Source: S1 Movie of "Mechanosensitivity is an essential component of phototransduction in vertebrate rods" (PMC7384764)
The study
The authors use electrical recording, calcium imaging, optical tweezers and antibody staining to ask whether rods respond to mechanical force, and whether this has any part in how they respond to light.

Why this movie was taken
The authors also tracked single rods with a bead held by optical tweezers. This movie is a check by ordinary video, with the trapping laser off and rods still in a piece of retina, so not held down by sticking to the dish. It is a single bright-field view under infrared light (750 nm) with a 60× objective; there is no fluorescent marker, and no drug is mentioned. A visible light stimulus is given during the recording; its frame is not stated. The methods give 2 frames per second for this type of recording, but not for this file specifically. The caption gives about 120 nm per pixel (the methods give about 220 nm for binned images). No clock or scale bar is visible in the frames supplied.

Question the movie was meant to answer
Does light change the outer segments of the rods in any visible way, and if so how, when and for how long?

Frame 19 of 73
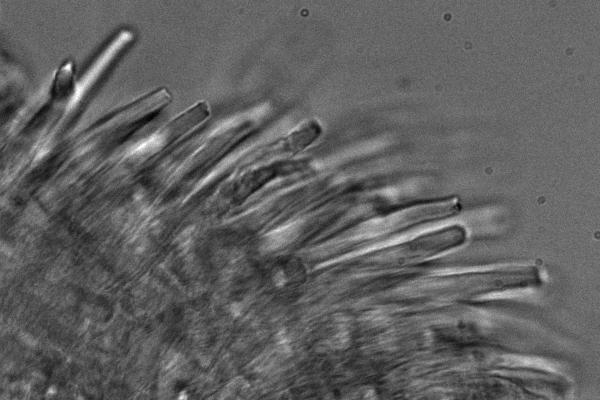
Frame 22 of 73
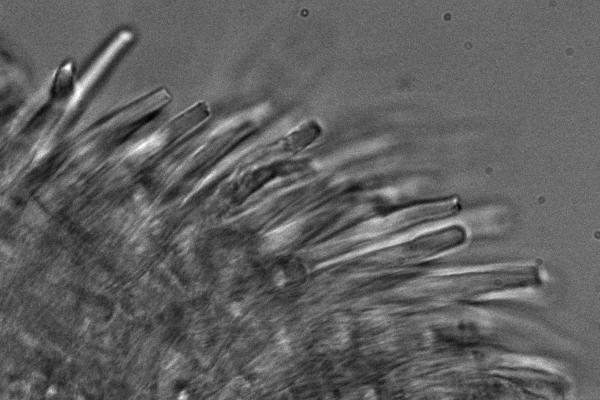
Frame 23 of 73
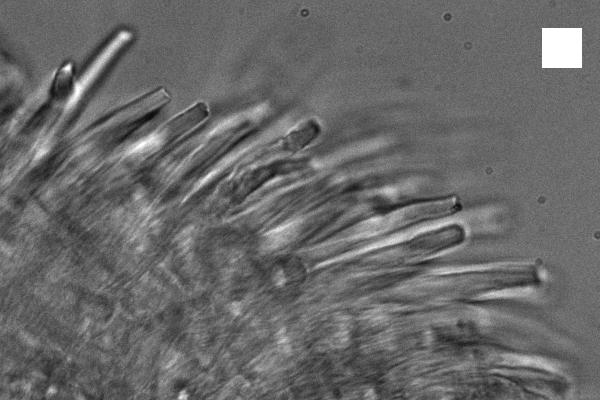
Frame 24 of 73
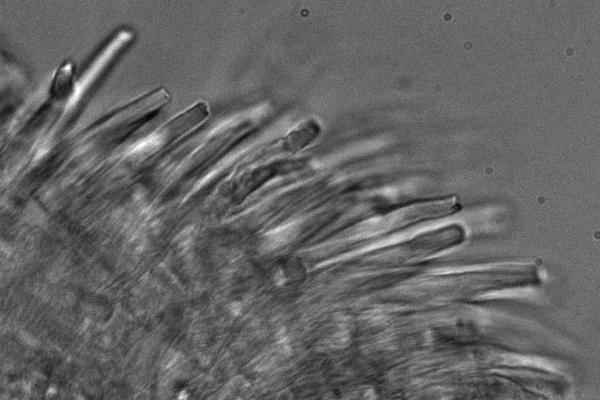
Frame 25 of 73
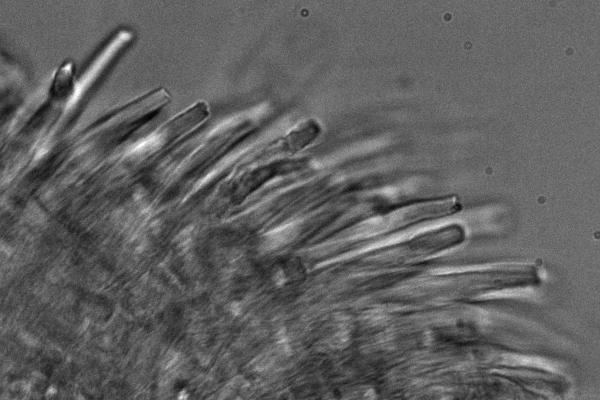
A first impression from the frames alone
Rod tips draw in together within one frame of the light. The movie notes measured all seven tracked tips moving inward relative to their own bases by 60-130 nm (caption scale) in the marker frame, after 22 frames of only slow common creep. The rods point in fanned directions, so one rigid translation cannot pull every tip along its own axis. Fast outer segment contraction is already reported in other rods. Here it appears to occur in unheld rods still in retina, with the trap off. Contraction as the cause is inference: tilt or heating is not excluded.

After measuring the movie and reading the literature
Light jolts the retina edge, not only rods
When the light comes on, all seven tracked rod tips jump inward within one frame, as the source paper already reports, but the retina around them jumps too and mostly in one shared direction, so this movie alone does not show that each rod shortens.

No dark, sham or bleached video exists for this movie, so the cause of the motion cannot be tested; the one decisive test available, tip against its own base, did not support the reader's claim.

When light reaches this piece of frog retina, the tips of all seven tracked rods step inward in frame 23, by 0.5-1.0 pixel. At frames 26-35, after leaked stimulus light is gone, the steps are 0.5-1.2 pixels, against noise of 0.03-0.06. The step is real. Fig 4A's bar and the Methods agree on about 0.22 um per pixel, not the caption's 0.12, so it measures about 0.10-0.26 um.

The source paper plots it: Fig 4 gives kymographs for six of these rods, 0.12-0.33 um, and calls it shortening. The finding is therefore not new.

The reader argued that fanned rods rule out a common shift. The fan covers only 46 degrees, and one shift toward the upper left explains 94% of the motion of the seven tips; motion purely along each rod explains 40%. Deep tissue jumps in the same frame. Tip against base, four of seven rods shorten and three lengthen, averaging zero by two methods (-0.04 +/- 0.18; 0.01 +/- 0.14). Both an ordinary and a layered injected contraction are recovered.

Several results point the other way. In frame 23 itself six of seven rods appear shorter (-0.27 +/- 0.15), though stimulus light contaminates that frame. Relative to deep tissue, seven of seven tips go inward by 0.7-1.0 pixel. A shared axial term beside the translation is -0.54 +/- 0.32 pixel, keeps its sign in every leave-one-out fit, and is absent in later creep. Individual slopes are imprecise. A real shortening of a few tenths of a pixel remains possible, and the paper's tweezers records support it independently.

Tissue deforms rather than sliding rigidly: the fringe moves about 0.9 pixel further left than deep tissue on the left. Shortening, bending, tilt or a sheet-like shift could each contribute; tip sharpness falls 5-16% in six of seven rods, which suggests some tilt or focus change. A stage jolt may add to the shared part.

The paper calls shortening transient, recovering in about 10 s with tweezers. Here none of seven tips recovers by the end of the movie, and the published kymographs look the same.

Judgement: step confirmed; individual shortening plausible but not isolated; shared displacement probably the larger part. Rapid rod contraction is known from OCT in rats and humans, and frog photoreceptor displacement is mentioned earlier. This is a caution about a published measurement, in one retina piece.

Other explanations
(1) Outer-segment shortening alone (reader, paper). For: 7 of 7 tips inward at onset; tweezers on single adhered rods, 100-200 nm; frame 23 slope in 6 of 7. Against: 3 of 7 rods do not shorten tip-to-base at frames 26-35, deep tissue moves, pure axial model 40%. About 20% as sole cause.
(2) Bending or sideways movement of rods, the meaning of transient retinal phototropism in earlier work. For: shared direction, sideways component in 7 of 7. Against: beam direction unknown, deep tissue moves. About 35% as contributor.
(3) Jolt of stage or sample (shutter, LED). For: instant, shared, persistent; no sham. Dust still within about 0.07 px excludes camera motion relative to it, but dust on optics would not show a stage jolt. Against as sole cause: a rigid jolt cannot give different steps in fringe and deep tissue. About 10% sole; partial share open.
(4) Heating: cannot be tested here, about 10%.
(5) Leaked light biasing tracking: may affect frames 23-24, cannot explain frames 25 on. Rejected as the cause, but it makes the frame-23 tip-to-base result unsafe.
(6) Tilt or focus change: tip edge energy falls 5-16% in 6 of 7 and rises 10% in r2, so some out-of-plane motion is likely; about 25% as contributor.

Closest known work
Nearest: PMC7384764 (source, opened): same movie, same rods, same step; what is left is only that tissue motion was not separated and the video step does not recover.
PMC12775420 (opened, passages): rapid rod OS contraction in rats (over 200 nm optical path, lasting seconds) and humans by OCT, measured between tissue layers; different species and method.
PMC4894434 (opened, passages): frog OCT; mentions transient photoreceptor displacement, possibly from oblique local stimulation.
PMC11186825 (opened, passages): rod OS expansion and other layer movements after light by OCT; opposite sign for the OS.
PMC3809571 and PMC4428573 (transient phototropic change): tried, not in the open collection, known by title only. The source's refs 4 and 24 (0.4-0.6 um shrinkage in frog) known only through its text.

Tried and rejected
First tracker run had a sign error and diverged; discarded. Camera motion relative to dust: none. Continued creep as the step: creep slope barely changes and the axial step equals about 40-70 frames of it. Leaked light as sole cause: step persists after frame 25. Translation from sideways components alone leaves 0.32-0.64 px extra inward in 7 of 7 (for contraction); adding rotation gives excess +0.23 to -0.33, inward in only 2 of 7 (against); neither decides. Translation fit is not specific to the step: it also explains 85% of late creep and 87% of early creep.

